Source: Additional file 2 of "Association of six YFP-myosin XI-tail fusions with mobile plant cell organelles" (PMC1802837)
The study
The authors express yellow fluorescent protein (YFP) fused to the tails of six Arabidopsis class XI myosins, without the motor domain, transiently in plant cells. They ask which organelles the fusions label and compare them with fluorescent markers for peroxisomes, mitochondria and Golgi bodies.

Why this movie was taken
It belongs to the tests of the peroxisome marker, with no myosin construct. Nicotiana benthamiana (tobacco) leaves were infiltrated with Agrobacterium carrying YFP fused to Arabidopsis catalase 2, an enzyme resident in peroxisomes, and imaged live by confocal microscopy 48 h later. Yellow is YFP; red is taken to be chlorophyll autofluorescence of chloroplasts, as in the paper's matching still figure. Expression is transient, so cells may differ in brightness. Single panel, 50 frames; the printed clock runs from 0 to 79.87 s, about 1.6 s per frame if evenly spaced. The movie plays at 16-fold speed. No scale bar is shown.

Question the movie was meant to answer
Where is the YFP signal in these leaf cells, and how do the labelled structures behave over time?

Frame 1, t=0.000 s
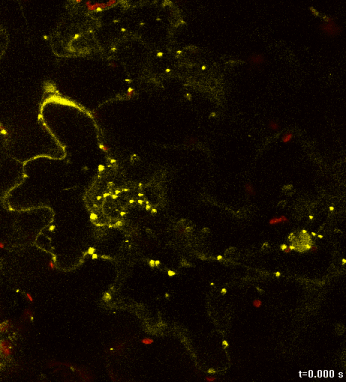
These are probably leaf epidermal pavement cells, whose lobed outline shows where a large vacuole presses the cytoplasm into a thin layer against the wall. Peroxisomes sit in this layer and in strands crossing the vacuole. They import catalase from the cytosol, and it breaks down the hydrogen peroxide made by their oxidases. In other plant work, peroxisomes travel mainly along actin, driven by class XI myosins. With no myosin construct here, the movie tests whether YFP-catalase marks peroxisomes and shows their ordinary behaviour.

At the start, YFP-catalase is concentrated in many separate bright bodies, as expected for peroxisomes, though no second marker confirms this. Some are scattered or paired, while about twenty cluster in a patch of weakly labelled cytoplasm whose curved rims enclose darker compartments, probably cytoplasm moulded around lobes of the vacuole; an unlabelled nucleus could lie among them. Others border a compact, diffusely labelled round body, six to seven peroxisome diameters across, perhaps a nucleus or a pocket of cytoplasm. Nuclear signal would have a precedent: a GFP-tagged amaranth catalase entered both peroxisomes and nuclei in tobacco (PMC5539789). Weaker YFP also traces the cortical cytoplasm and thickens in one lobe, and a second, fainter round body lies just outside that lobe. Some fusion is therefore probably outside peroxisomes, awaiting import or exceeding import capacity. The sparse chloroplasts, seen by chlorophyll autofluorescence, lack obvious YFP; a few have peroxisomes beside them, which could reflect contact or simply crowding in thin cytoplasm. One frame cannot show which peroxisomes are moving or tethered.

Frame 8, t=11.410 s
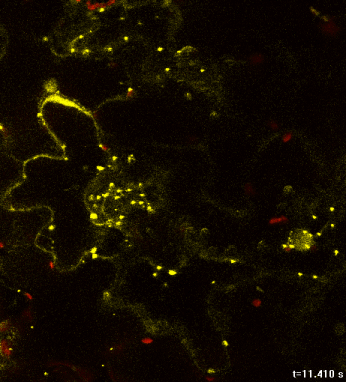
Peroxisomes in these cells are behaving in at least two ways: some run along cytoplasmic strands while others stay nearly in place. In the strand that passes below the diffusely labelled round body, several YFP-catalase bodies travel in file away from that side toward the central cell, advancing in the later frames by roughly one to four of their own diameters per frame. Sharing one path and direction suggests transport along a polarised track, probably an actin bundle with endogenous class XI myosin, though cytoplasm streaming in the strand could carry them too. Simple diffusion would not readily give such a run.

By contrast, the peroxisomes of the central cluster only jostle, typically by less than one diameter between frames, and most along the lobed cell edge barely move, so they are probably tethered or disengaged from motors. Two touching bodies in the central cell pivot and then part, which need not mean division. One bright peroxisome near the lower lobe fades and is lost, most likely by leaving the focal plane.

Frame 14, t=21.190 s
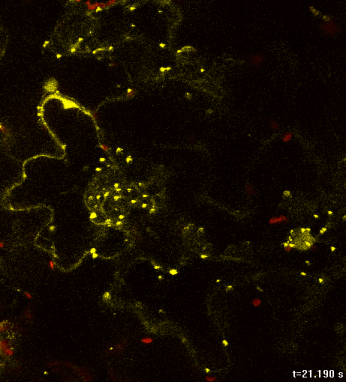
The cytoplasm itself is being remodelled, alongside the peroxisomes. In the upper lobe, the thickened layer carrying diffuse YFP-catalase draws up into a pointed mound that bulges into the vacuole side, about a third thicker than the layer was before, while the layer at the lobe tip thins. Probably actomyosin is gathering cytoplasm already there rather than adding more, perhaps as the base of a strand, though a tilt of the layer through the focal plane could contribute.

Peroxisomes also stop, start and turn back. On the strand below the diffusely labelled round body, the leading one halts, reverses at about 15 s and within two frames runs some four diameters back toward that body, while the next keeps moving toward the central cell. Opposite runs so close together cannot be one uniform stream, and fit individual engagement with tracks of differing polarity, or local counter-flows. In the upper region, a second body arrives beside a near-stationary one within about a frame, and the two stay together, changing only their orientation. Just above the central cluster, one elongated body resolves into two that separate slightly; overlapping peroxisomes parting is as likely as fission. The cluster still only jostles, keeping its place while nearby peroxisomes travel.

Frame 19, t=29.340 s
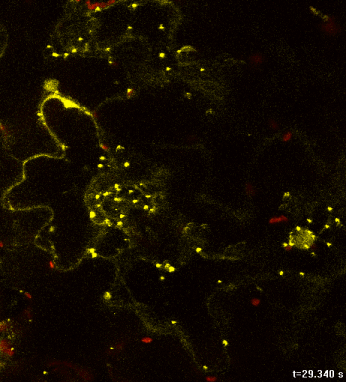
Peroxisomes in this interval move by individual stop-and-go runs along shared paths. Below the diffusely labelled round body, two run the same way toward the central cell: the leader covers most of its distance first and then nearly halts, while the follower speeds up late and reaches the leader's starting point. The one that had turned back rests between strand and round body until about 26 s, then moves on toward that body. Uniform bulk flow would carry them together, so separate engagement with actomyosin is more likely, although local streaming could also vary. In the upper region the pair parts after all: one body leaves, trailing another that moves ahead in the same direction, and its partner stays, so their contact was temporary.

Cytoplasm is also rerouted above the lower lobe, where a fine, straight cord with weak YFP-catalase becomes distinct, cutting across a bend of the cortical layer. It is probably a strand pulled across the vacuole along actin, though it could have risen into focus. A peroxisome advances along the layer beyond it. The upper cell's elongated body gives way to a compact spot, so its length was transient. The mound in the upper lobe has stopped growing and looks slightly lower. The clustered peroxisomes still only jostle.

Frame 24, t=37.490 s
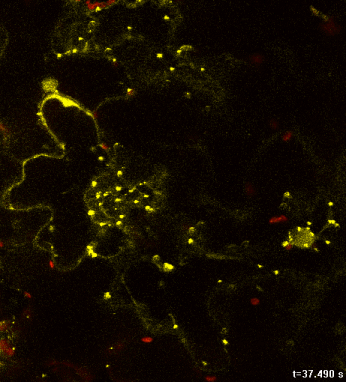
Individual peroxisomes now appear to pass one another on a shared path, which favours selective motor engagement over uniform flow. Below the diffusely labelled round body, the trailing peroxisome catches the nearly halted leader, their YFP-catalase signals merge for one frame, and one body then runs on while the other barely creeps. The runner keeps a similar pace before and after, and keeps the follower's smaller, dimmer form while the one left behind is bright and round like the leader, so it probably overtook rather than handing its motion on. It heads onto the strand used by an earlier runner.

A thin labelled strand links the round body to peroxisomes beyond it, as expected if cytoplasmic strands converge there. Traffic is also two-way above the central cluster. Two peroxisomes approach the cluster, one appearing at its outer flank, while a neighbouring pair shifts away and one of the pair fades, probably out of focus. Oppositely oriented actin bundles or local counter-streams could explain this. Most clustered peroxisomes still jostle in place, so the cluster may be a holding region with exchange at its edge. The cytoplasmic mound shows no further growth, and the fine cord above the lower lobe persists.

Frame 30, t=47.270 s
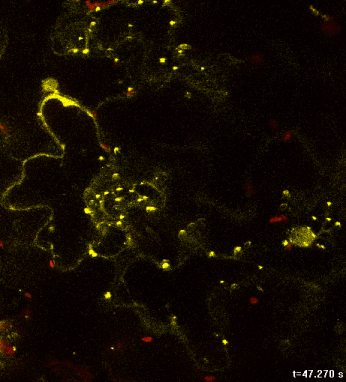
The peroxisome that ran on in the last interval now completes its run and stops, while the one it left behind restarts, which adds support for individual engagement and release of actomyosin. The runner follows the horizontal strand into the central cell, covering about three of its own diameters per frame until about 44 s, then it only creeps. The other creeps at first, speeds up late and reaches the place the runner occupied at 37 s. A stream that changes over time and place could still mimic this. A third YFP-catalase body brightens almost in place behind the stopped runner, so it probably rose into focus.

On the upper cell's lower margin, one peroxisome closes up on a neighbour that stays put, while another drops onto the margin at the foot of a labelled strand, so here too cytoplasm is not carrying all of them together.

Most clustered peroxisomes still jostle; one arrival at the left flank fades, probably out of focus. On the cluster's other side a dark compartment gains a sharper labelled rim with peroxisomes along it, probably a lobe of vacuole being enclosed by cytoplasm or coming into focus. Fewer peroxisomes now border the round body's upper side; one of them moves off outward.

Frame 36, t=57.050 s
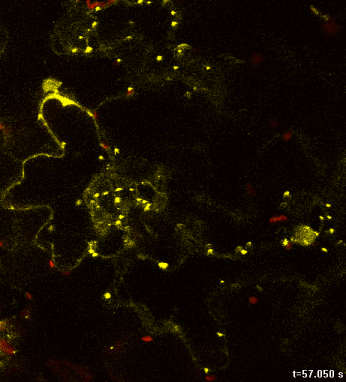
Another peroxisome now repeats the route, at least the third to take this strand into the central cell since the start, so the track persists while individual passengers come and go. The body that restarted last time runs from below the diffusely labelled round body onto the horizontal strand. It advances about two to three of its own diameters per frame, slows midway, then speeds up to reach the place where the previous runner had halted. It passes peroxisomes that barely shift, which again favours individual engagement, probably through myosin on actin. The previous runner has meanwhile dimmed after a short sideways shift, probably by leaving focus.

One bright peroxisome leaves the left flank of the central cluster over several frames, supporting exchange at its edge while most others jostle. Near the lower lobe, another rests until about 52 s, then creeps along the margin, so engagement can also give slow movement. The fine cord above the lower lobe weakens, so if it was a strand it was short-lived. The mound inside the upper lobe keeps its shape. The separate round body outside that lobe is wider and brighter than at the start, probably because it is rising into focus, and a small bright body, probably a peroxisome, emerges at its edge.

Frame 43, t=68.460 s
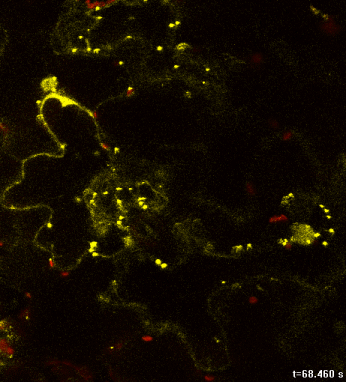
Peroxisomes in this interval form and dissolve brief pairs, showing that contact does not commit them to stay together. In the upper cell, one approaches a neighbour within a frame or two and remains beside it, while on the lower margin a clumped YFP-catalase signal resolves into two, one body moving along the margin as the other stays. The large central body also parts into two by 68 s; since separate bodies had closed up there earlier, parting is more likely than fission.

Another upper peroxisome creeps until about 62 s, shifts about two diameters, then nearly halts while its neighbours barely move, again favouring individual engagement. A fainter one, which had run across the upper region until about 59 s, turns and creeps back the way it came.

The latest runner fades at the end of the strand, as the previous one did, so the track may dip out of focus there. Bodies near the lower lobe also fade with little travel, probably for the same reason. At the round body outside the upper lobe, the small bright body creeps around the rim by about two diameters, as a peroxisome held at that surface would. The mound inside the lobe is unchanged.

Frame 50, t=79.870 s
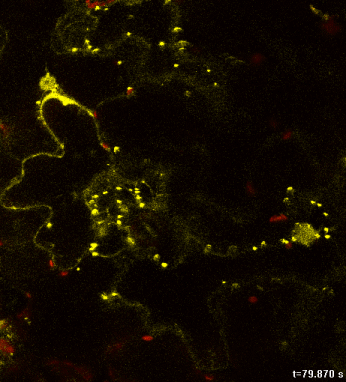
A peroxisome travels along a faint strand to the round body outside the upper lobe. It appears on the strand at about 73 s, approaches by roughly five of its own diameters, slowing as it comes, and meets the body's edge by the end. This body thus gathers peroxisomes and receives a strand, like the other round body. Both could be nuclei, although a cytoplasmic pocket remains possible.

Beyond the first round body, three peroxisomes in file start around its far side together, keeping their order. The first two advance about two and a half diameters, while the third covers less and steps back, so a shared track with separate engagement fits at least as well as streaming. On the horizontal strand, a peroxisome leaves the body's near flank late and draws up behind one that barely moves, suggesting continued use of the route.

Contacts stay reversible: the central pair separates further, one partner dimming as it shifts while the other stays. In the central cluster, a clump spreads into a short file as neighbours jostle. YFP-catalase thus remains mainly in discrete bodies with mixed mobility, consistent with peroxisomes, plus diffuse signal in cytoplasm and the round bodies.

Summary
These leaf cells, probably epidermal pavement cells, concentrate YFP-catalase in discrete bodies with the expected behaviour of peroxisomes and keep some in cytoplasm pressed between vacuole and wall. Peroxisomes differ in mobility. From 0 to 80 s, most of those in the central cluster jostle in place, with some exchange at the edge. Others run, pause, restart and sometimes turn back along strands. At least three take one strand into the central cell: the first by about 15 s, the second from about 36 to 44 s after probably overtaking the third, and the third between 47 and 57 s. One reverses at about 15 s while its neighbour runs on. Different passengers moving at different times and in opposite directions fit individual engagement with tracks, probably actin and myosin XI, better than one uniform stream; local flow may still contribute. Pairs form and part throughout, without clear fission. Cytoplasm is reshaped too: a thickening inside the upper lobe becomes a pointed mound by 21 s and then holds its shape, and a fine cord appears above the lower lobe by about 24 s and is gone by about 60 s.

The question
The movie answers it partly. YFP-catalase lies mainly in many small, separate bodies, consistent with peroxisomes, plus weaker diffuse signal in cortical cytoplasm and two rounded bodies. Chloroplasts show no obvious YFP of their own. The 0 s frame shows this, and the pattern persists at 79.87 s. Behaviour is clearer: runs of up to three or four body diameters per 1.6 s frame along strands, slow creeping, and long rests, best seen by comparing 21, 37 and 57 s. The movie does not prove organelle identity, because no second peroxisome marker is present, and it does not show what drives movement. Hitchhiking is possible: in N. benthamiana, recruiting extra myosin to the ER also enhanced peroxisome movement (PMC13680970). Bodies leaving focus limit tracking, and without a scale bar, speeds are only relative.

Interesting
1. A peroxisome stays against one chloroplast in the upper region from 0 to 79.87 s, its centre within about one of its own diameters of the chloroplast's, while others travel. This could be a tether aiding metabolite exchange. The persistence is clear; a tether is only a guess. Optical-tweezer pulling, or tracking contacts after actin depolymerisation, would test it.

2. Two compact, diffusely labelled round bodies each hold peroxisomes at their edge and join thin strands. They could be nuclei, since a GFP-tagged amaranth catalase reached both peroxisomes and nuclei in tobacco (PMC5539789), or cytoplasmic pockets where strands meet. I am confident of the association but not of the identity. A nuclear marker with z-stacks would identify them; an actin marker would show whether tracks converge there.

3. The round body outside the upper lobe widens and brightens throughout, probably by rising into focus. A small body creeps around its rim after about 57 s, and from 73 s a peroxisome approaches along a faint strand, slowing as it arrives. The approach is clear; delivery to, or capture at, this surface is a guess. Fast z-stacks with actin and nuclear markers, with and without latrunculin B, would decide.

